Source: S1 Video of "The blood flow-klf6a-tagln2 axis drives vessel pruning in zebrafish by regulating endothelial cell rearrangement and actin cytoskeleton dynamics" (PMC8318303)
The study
The authors use live confocal imaging of transgenic zebrafish embryos to follow how the caudal vein forms from the ventral capillaries of the caudal vein plexus in the tail, and test what blood flow and candidate genes do in it.

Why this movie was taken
It is a fast scan of the caudal vessels of a live Tg(flk1:EGFP;gata1a:dsRed) embryo at 48 h post fertilization, the first of five such recordings (48 to 58.5 h), made to measure red blood cell velocity in two neighbouring branches of a vascular loop. No gene knockdown or drug treatment is stated; embryos for time-lapse imaging were held in low-melt agarose without tricaine. Green is EGFP in endothelial cells (vessel walls); red is dsRed in red blood cells. Single panel, 72 frames; the printed clock runs from 0 to 9.868 s, about 0.14 s per frame. Scale bar 100 µm. The two measured branches are not marked in the frames.

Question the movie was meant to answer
How do red blood cells move through the two neighbouring branches at this stage, and at what speed in each?

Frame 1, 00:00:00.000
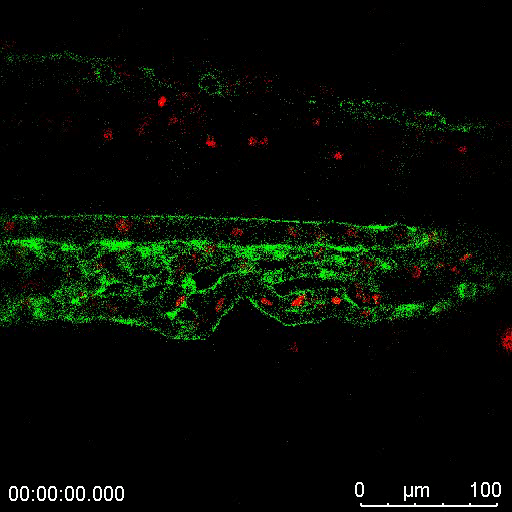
The system is the caudal circulation of a 48 h zebrafish tail, where a venous network is being remodelled while it carries blood. The caudal artery normally takes blood toward the tail tip, where it turns and drains headward through the caudal vein plexus. flk1:EGFP outlines the artery as a straight, unbranched tube about 20 µm wide, tapering toward what is probably the tail tip; the patchy endothelium near the dorsal edge is probably the dorsal longitudinal vessel.

Below the artery, the plexus is still a honeycomb. Endothelial walls surround dark, avascular gaps that split the flow, so neighbouring channels part and rejoin as loops. A single caudal vein has therefore not yet replaced the ventral capillaries here. The ventral wall is notched midway, narrowing the lowest channel at that point.

gata1a:dsRed erythrocytes lie in the artery and in several plexus channels, so these are perfused or at least open. Several in the ventral channels are elongated, probably from deformation, tilt or movement during the scan.

The recording asks how flow is shared between two branches of one loop. In other vascular beds, flow differences, sensed by endothelium as shear stress, can decide which branches persist. One frame gives neither direction nor speed.

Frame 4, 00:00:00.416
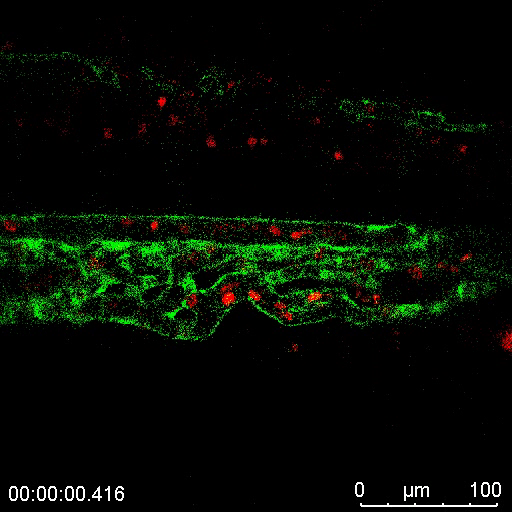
Blood is circulating through both the artery and the lowest plexus channel. Erythrocytes in the artery take up a new pattern in every 0.14 s scan, too quickly for me to match individual cells or read direction.

In the lowest channel, cells are also replaced from scan to scan. Near the ventral notch some would fit a headward step of about 20 µm, but neighbours here lie only some 20–30 µm apart, so longer steps or the opposite direction fit as well and I take no speed from them. Headward drainage is what the anatomy predicts: in other embryos of this age most circulating cells run in a loop made by the dorsal aorta and the most ventral venous branch (PMC10706262). Tailward of the notch, cells lie dorsal and ventral to a slender endothelial partition inside the channel, so flow is probably divided there.

A few dsRed-positive cells just beneath the artery barely move. They may be stalled erythrocytes or erythroid progenitors lodged in this haematopoietic tissue. Most signals dorsal to the artery also stay put and are probably not circulating cells, so occupancy alone does not prove perfusion. The endothelial walls and notch are unchanged, as expected for remodelling that is far slower than flow.

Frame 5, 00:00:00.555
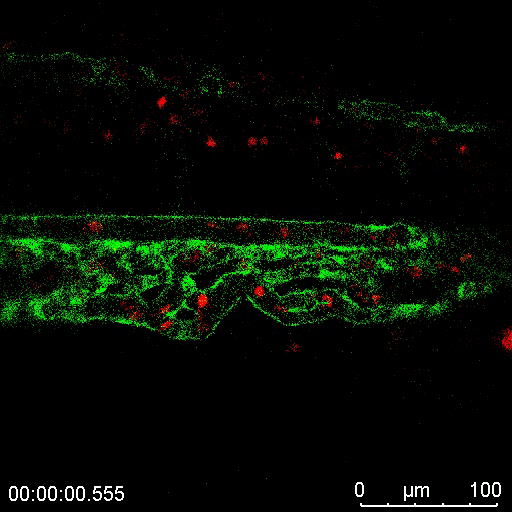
Erythrocytes reach both sides of a small endothelial island headward of the notch. This gap, about 15–20 µm across, splits the ventral channel into a short dorsal and a short ventral route; two cells now lie just headward of it, one level with each route, and dimmer ones lie at its tailward face. Together with the slender partition tailward of the notch, this gives at least two small loops in one channel, and either could be the measured one. How red cells split here probably depends on each route's resistance, but one interval cannot give separate speeds.

A bright erythrocyte just headward of the notch and another on its tailward flank could each have moved about 19 µm headward in 0.14 s. With neighbours this close, longer steps fit too, so this is not a measured speed.

In the artery, several cells fit a tailward shift of about 40–70 µm (300–500 µm/s), though mismatching is possible. dsRed-positive cells near the tailward end of the plexus hardly move, so that region cannot be assumed to be flowing.

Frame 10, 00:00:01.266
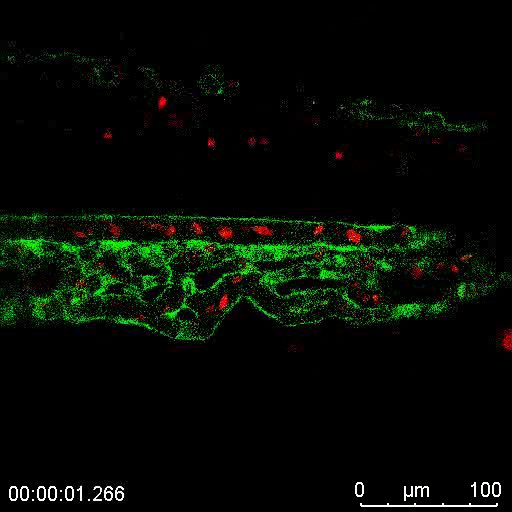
Red cells reach this part of the tail unevenly. The artery holds few erythrocytes at 0.69 s, a train of them at 0.83 s and a crowd now. That tells how many cells arrive, not how fast the blood moves, so it neither shows nor excludes a heartbeat pulse. Arterial matches favour tailward shifts of roughly 55–120 µm per scan (400–850 µm/s), but cells in a train look alike, so the flow is fast rather than well measured.

In the ventral channel, several erythrocytes gather tailward of the notch at 0.99 s, some beside the slender partition and some on the flank. Only two scans later that stretch is empty, while an elongated cell hugs the notch's headward flank. If that cell is the bright one that lay along the ventral wall at 1.13 s, it moved about 70 µm (500 µm/s); shorter steps from dimmer cells over the notch fit as well. Either way, the group has passed on or left the optical plane within about 0.3 s. The dsRed-positive cells near the tailward end still barely move.

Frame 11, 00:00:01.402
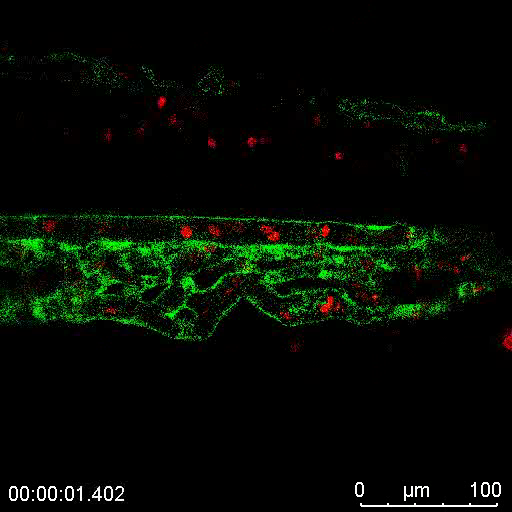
A new group of erythrocytes has entered the ventral channel tailward of the notch, a stretch that was empty one scan earlier. Two or three cells lie clumped at the tailward end of the slender partition, where the stream must divide, and another sits along the ventral wall closer to the notch. The clump has no clear source in the preceding scan, so its cells either covered roughly 40 µm or more in 0.14 s (300 µm/s or faster) or came in from outside the optical plane.

Headward of the notch, the bright elongated erythrocyte has left its place and only paler cells remain. Red cells therefore pass as loose groups separated by nearly cell-free stretches; plasma presumably keeps flowing between them. The arterial cells fit more than one tailward shift, so this interval gives no arterial speed. dsRed-positive cells under the artery still stay put.

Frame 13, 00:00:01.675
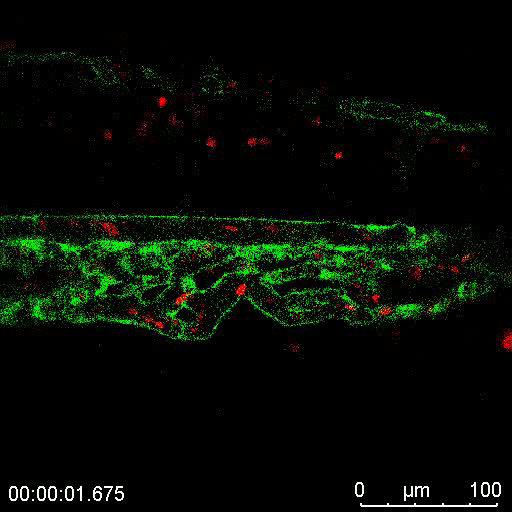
A file of erythrocytes leaves the ventral channel faster than single cells can be followed. By 1.54 s the clump has been followed or replaced by a file several cells long on the ventral side of the slender partition. One scan later that stretch is empty, with a bright erythrocyte at the notch apex and another against the dorsal side of the island headward of it. If the apex cell came from the file, it covered roughly 50–65 µm (350–450 µm/s); it could instead be a cell that was already on the flank, only about 20 µm away. The disappearance of the whole file, unless it left the optical plane, favours fast passage.

Other erythrocytes lie ventral and headward of the island, so both routes around it probably receive cells, but tracks across the fork are too ambiguous for separate speeds.

In the artery, a train including a recognisable pair shifts about 48 µm tailward (350 µm/s), then gives way to sparse, elongated cells. The dsRed-positive cells under the artery remain almost stationary.

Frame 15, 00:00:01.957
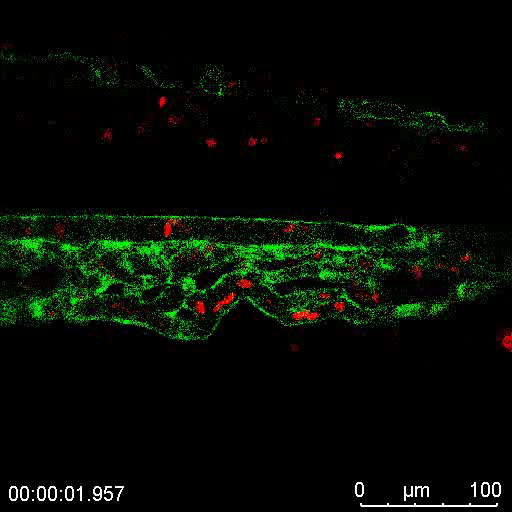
A dense train of erythrocytes is crossing the notch, and it shows why venous speed is hard to read here. Bright cells lie along the ventral side of the slender partition at 1.81 s, with another pair farther tailward and three cells over the notch. In the next scan the arrangement looks almost the same, as if three cells had kept order and advanced only 12–20 µm while the file beside the partition barely moved. But the file could equally have run over the notch, about 55–65 µm (400–470 µm/s), with the pair behind it taking its place. Regularly spaced cells that move about one group length per scan would look nearly still.

One erythrocyte on the headward flank is drawn out along the channel, probably by shear in this narrowing or because two cells overlap.

Arterial matches are about 75–95 µm tailward, then 40–55 µm. The leading venous cells are just reaching the island, so their choice of route remains unresolved.

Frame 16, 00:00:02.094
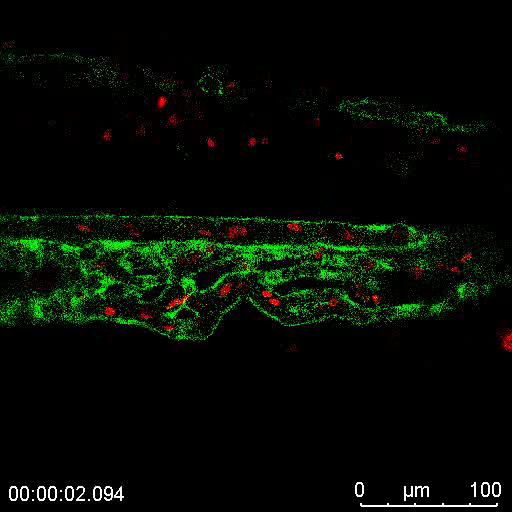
The train of erythrocytes has moved on, and its leading cells seem to have split at the island headward of the notch. One elongated cell now lies on the island's dorsal side and another along the ventral wall below it, so one group has probably divided between both routes. Possible steps are about 18–50 µm dorsally and 28–46 µm ventrally, but they overlap and depend on the matching, so neither route is demonstrably faster.

The file beside the slender partition tailward of the notch has gone, and two cells now climb the tailward flank. If they are the rear of that file, they moved about 28–45 µm (200–320 µm/s); if the file passed right over the notch, its cells went farther.

The artery holds more cells, several fitting a 40–53 µm tailward shift (290–390 µm/s). dsRed-positive cells beneath it remain in place.

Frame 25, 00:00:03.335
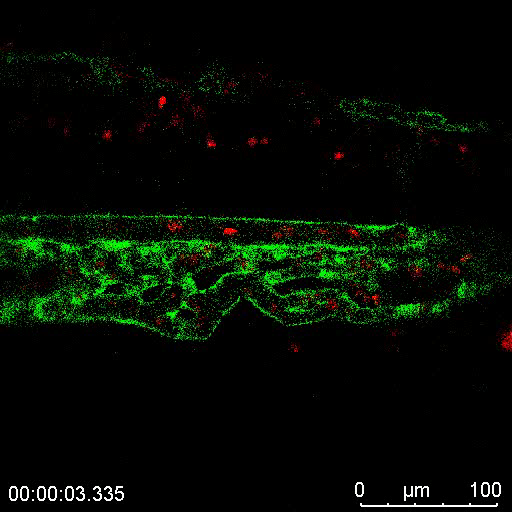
Erythrocytes reach the ventral channel in uneven clusters, so how many red cells it carries changes while its walls do not. At 2.23 s a cell sits on the dorsal side of the island, close to where the elongated one had been, and it may be a lingering cell or a replacement. A large cluster fills the stretch beside the slender partition at 2.50 s. It is gone by 2.78 s, and by 2.92 s the notch is almost clear as well.

For about 0.4 s, from 2.78 to 3.20 s, the partition stretch then holds hardly any erythrocytes, although single cells still appear at the notch. Now only pale, sparse cells remain. Plasma may keep flowing, but velocity cannot be read without cells to follow. Such gaps probably come from how red cells are shared out at upstream branches, and they follow no steady rhythm so far, so they are not evidence of heartbeat pulses. Separate branch speeds remain unresolved.

The artery is sparse at 2.50–2.78 s, then carries a train by 3.06 s, too ambiguous to match from scan to scan.

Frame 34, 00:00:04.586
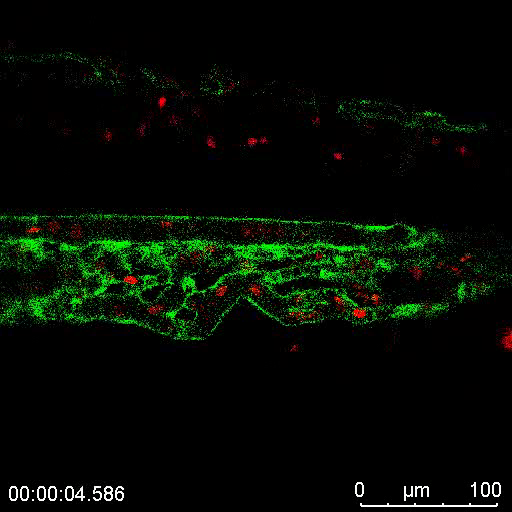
Deep in the honeycomb, one erythrocyte gives the first path that can be followed cell by cell. From 4.03 to 4.59 s it slides ventrally and tailward between endothelial walls, dorsal to the main channel and headward of the island. It advances only 6–9 µm per scan, about 50–60 µm/s, far slower than the artery appears. The inner mesh is therefore perfused, but weakly, and locally against the headward direction of drainage, as cross-connections in a plexus can be.

In the ventral channel, two bright erythrocytes lie on the tailward side of the notch at 3.61 s. By 3.75 s that flank is clear and cells lie headward of it; if they are the same, they moved about 43–60 µm (310–430 µm/s). By 3.89 s erythrocytes lie dorsal and ventral to the island together, so both routes share red cells. Shorter steps can also be drawn there, but with so many similar cells they do not give branch speeds.

A bright cell near the notch apex holds almost the same place in the last two scans and could be lingering or replaced. Endothelial walls are unchanged.

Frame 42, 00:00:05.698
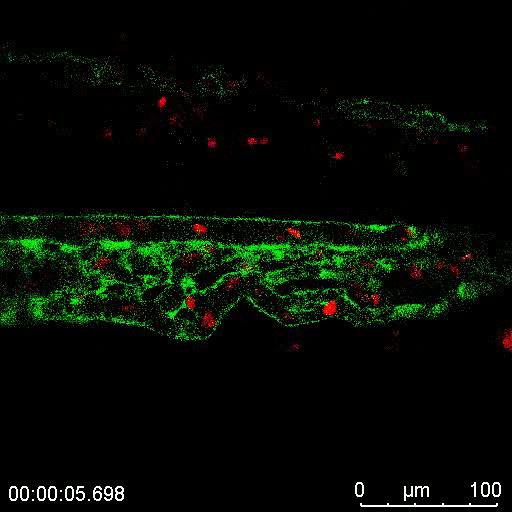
The slow erythrocyte in the inner mesh squeezes through a tight passage and probably joins the main drainage. At 4.73 s it has advanced another 6 µm; then it almost stops, creeping 2–3 µm per scan (15–20 µm/s) until 5.00 s where the endothelial walls pinch together. At 5.14 s a bright cell lies about 13 µm away inside the ventral channel, now displaced headward. It is probably the same cell, let through and picked up by faster flow, and it cannot be found afterwards. So a narrow cross-connection can hold up a red cell for about 0.3 s without being blocked.

In the ventral channel, erythrocytes twice reach the island nearly side by side, at 5.00 s and now, one toward its dorsal side and one nearer the ventral wall. Both entrances therefore keep receiving cells, but steps of 16 µm and of 45–60 µm fit equally well, so separate branch speeds remain unresolved.

A bright dsRed cell appeared inside a small endothelial ring dorsal to the artery at 5.56 s and was gone in the next scan, so at least one dorsal vessel probably carries occasional erythrocytes.

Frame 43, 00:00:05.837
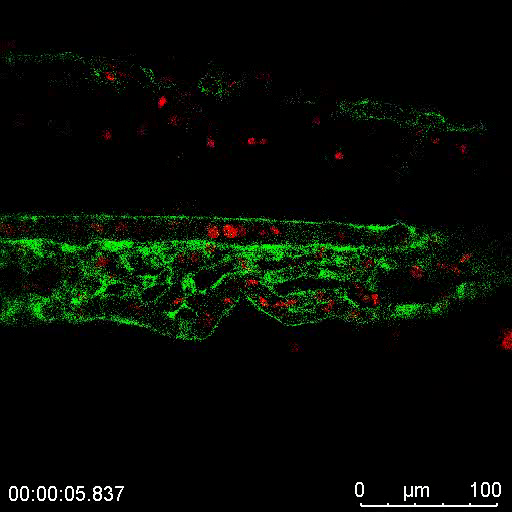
A fresh group of erythrocytes has reached the notch. The tailward flank, nearly empty one scan ago, now holds a file of elongated cells that begins on the dorsal side of the slender partition, with another cell near the notch apex. This suggests that the partition's dorsal route is open to red cells too. If the large bright erythrocyte at the partition's tailward end joined this file, it moved about 27–49 µm (195–350 µm/s), although it may instead have passed on or left the plane.

At the island headward of the notch, an elongated cell on the dorsal side could have crept about 10 µm from the entrance or arrived from near the notch (about 40 µm), while a paler cell toward the ventral side either lingered or replaced its predecessor. This prevents a speed comparison.

Arterial erythrocytes now form a train, with loose matches of 55–65 µm tailward (400–480 µm/s). Another dsRed signal within dorsal endothelium supports occasional perfusion there.

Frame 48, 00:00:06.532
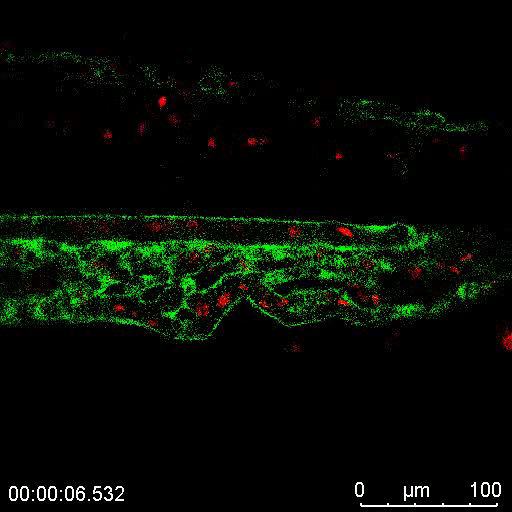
Erythrocytes keep passing the notch in groups, and one route may hold a cell back briefly. A pale cell remains on the flank at 5.98 s, and by 6.12 s the flank is nearly clear. A bright cell then lies along the ventral side of the slender partition. It may be the elongated one on the notch's headward flank at 6.26 s, which would be about 70 µm (500 µm/s). In the last scan, steps of 11–15 µm over the notch can also be drawn, but the cells are spaced so closely that I would not read them as slow flow.

At the island, an erythrocyte holds nearly the same place dorsal to it from 5.84 to 6.12 s, while cells on the ventral side appear and go. The dorsal cell may be lingering there, which would hint at slower dorsal passage, but successive replacements would look alike. A paler cell also lies along the ventral wall farther headward, so that stretch remains open.

Arterial steps are not consistent from scan to scan until the last, when the brightest cells fit about 55–70 µm tailward.

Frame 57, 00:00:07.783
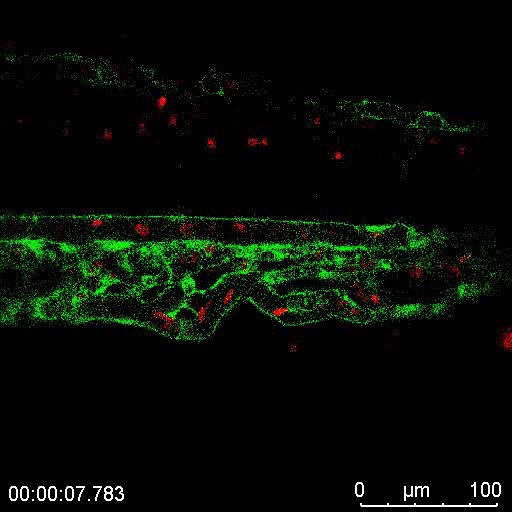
Venous erythrocytes continue over the notch as spaced files. In the first scan four cells could have kept their order and advanced about 19–27 µm (140–190 µm/s), the leading one passing dorsal to the island. It is an attractive match, but files spaced at about the same distance can line up like this by chance, so I would not take it as the dorsal route's speed.

By 7.23 s cells lie on the notch's headward flank and beside the island. At 7.37 s that stretch has nearly emptied while a new file lines up over the notch and down its tailward flank, so one group has been replaced by the next within a single scan. In the scan after that, three arterial cells or clusters fit a 70–85 µm tailward shift (about 550 µm/s).

Groups and gaps follow one another irregularly, which suggests variable red-cell supply rather than a readable heartbeat; at seven scans per second a beat near 2–3 Hz would be sampled only two or three times. By now spaced erythrocytes again occupy the notch flanks and the sides of the island, and the endothelium is unchanged.

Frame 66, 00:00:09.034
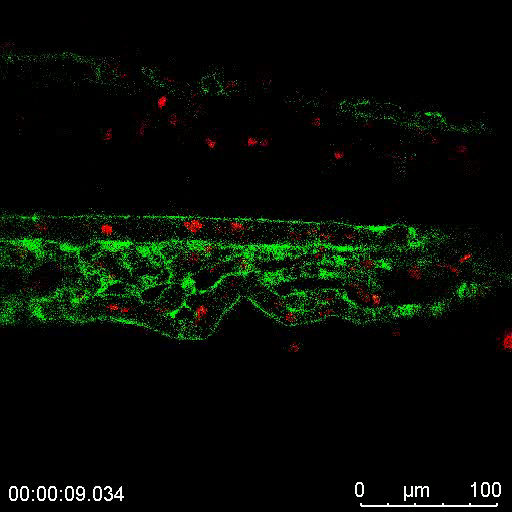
A group of erythrocytes leaves the notch and appears on both sides of the island. Three cells or clusters span the notch and its headward flank at 8.07 s. One scan later that stretch is nearly clear and cells lie dorsal and ventral to the island. Plausible steps are about 27–36 µm into the dorsal route (190–260 µm/s) and 40–55 µm along the ventral side (290–400 µm/s), but crossed matches are possible, so I would not call the ventral route faster.

A bright erythrocyte sits at the island's tailward face at 8.48 and 8.62 s. That place is empty at 8.76 s, and a bright cell is there again at 8.90 and 9.03 s. At least two successive occupants are therefore likely, each held for no more than a scan or two. Red cells do linger at bifurcations in other microvessels (PMC13351919), and brief lingering could explain this, but quick replacement in a well-filled stream would look alike.

In the artery, sparse around 8.76 s, a train then shifts 54–65 µm tailward in the last scan (390–470 µm/s).

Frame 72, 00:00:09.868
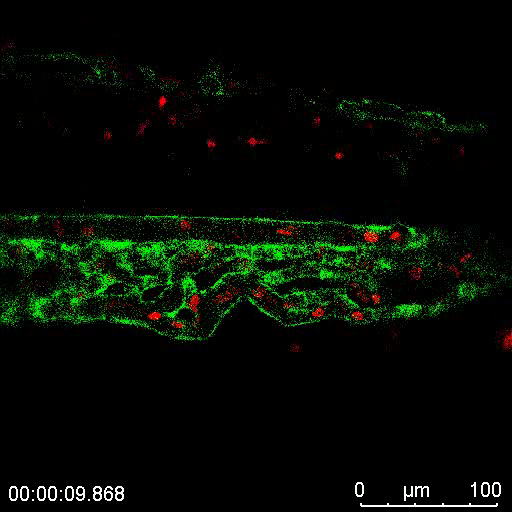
Blood is still draining through the ventral channel with the same irregular groups and gaps. By 9.31 s the notch and the routes around the island are nearly empty of red cells. By 9.73–9.87 s spaced cells again lie over the notch and on both sides of the island. Steps of 11–19 µm can be drawn between these last scans, but this spacing produces such matches by chance, so they do not show a slow phase. An arterial pair shifts 60–67 µm tailward (430–480 µm/s).

The bright cell at the island's tailward face has paled by 9.17 s and that place is occupied again by 9.73 s, so any pause there is brief, not a plug.

Taken over the whole recording, the arterial pattern shifts tailward by about 59 µm per scan (425 µm/s). The venous pattern between the partition and the island shifts headward, best fitted by 65–70 µm per scan (about 480 µm/s), a weaker estimate. At 48 h, then, both routes around the island, and both beside the slender partition, carry red cells, but with cells moving farther per scan than their spacing I cannot give each route its own speed.

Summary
The artery carries erythrocytes tailward, and blood drains headward mainly through one ventral channel of a honeycomb plexus. This fits other work, in which most circulating cells at 48 h run through the aorta and the most ventral venous branch (PMC10706262). Two small structures split that channel: a slender endothelial partition tailward of the ventral notch and a ring-shaped endothelial island headward of it. Over 9.87 s the walls stayed unchanged while red cells kept passing.

Pooled over all scans, the arterial pattern shifts about 59 µm tailward per scan (425 µm/s). The ventral channel's pattern shifts headward, best fitted by 65–70 µm per scan (about 480 µm/s), though more weakly. Single venous intervals are unreliable: apparent orderly advances of 10–20 µm are as common between unrelated scans as between consecutive ones. Red-cell supply varied strongly, from a dense train at 1.54–1.96 s to an almost empty channel at 2.78–3.20 s, without a measurable rhythm. In the inner mesh one erythrocyte could be followed from 4.03 to about 5.14 s at 50–60 µm/s, slowing at a tight passage before probably joining the ventral channel.

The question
The movie answers this partly. The measured branches are unmarked. Both routes carry red cells at either candidate loop: beside the tailward partition, the dorsal route held cells in 26 and the ventral in 28 of 72 scans; around the headward island, in 32 and 23. Occupancy is not speed, because a slower route holds each cell longer.

Separate speeds remain unresolved. Cells move farther in 0.14 s than their spacing, so matches at the forks, such as those at 3.75–3.89 or 8.07–8.21 s, have several solutions. I cannot call either branch faster. One stage without perturbation also cannot show whether flow decides which branch persists.

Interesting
Flow in the plexus is steeply unequal. The tracked inner cell moved about eight times slower than the pooled ventral estimate, and partly tailward. In addition, no passing red cell appeared in the position just dorsal to the large gap tailward of the notch, where cells do pass in the 51 h recording of the series. That route may become perfused between these stages, or simply lie out of plane here. My confidence in the slow cell is high, in the new route low; a plasma tracer imaged in depth at both stages would test it.

Heartbeat pulsation is plausible but not shown. Wild-type embryos at 2 days have been measured at about 162 beats per minute (PMC10721208), which this movie would sample fewer than three times per beat. Red-cell counts in the artery and vein show no such rhythm, but counts are a poor guide to velocity. Imaging at 100 frames per second or more with simultaneous heart recording would settle it.

Erythrocytes may pause where the stream splits. A bright cell lay at the island's tailward face at 8.48–8.62 s and again at 8.90–9.03 s, but the place was empty at 8.76 s. Overall, consecutive occupation was hardly more frequent than chance, so my confidence is low; sparse labelling and faster imaging would help.

Some dsRed-positive cells under the artery and near the tailward end of the plexus stayed within about 1–2 µm throughout. They could be resident erythroid progenitors or trapped erythrocytes. Their immobility is clear, their identity is not; a progenitor marker and a plasma tracer would help.

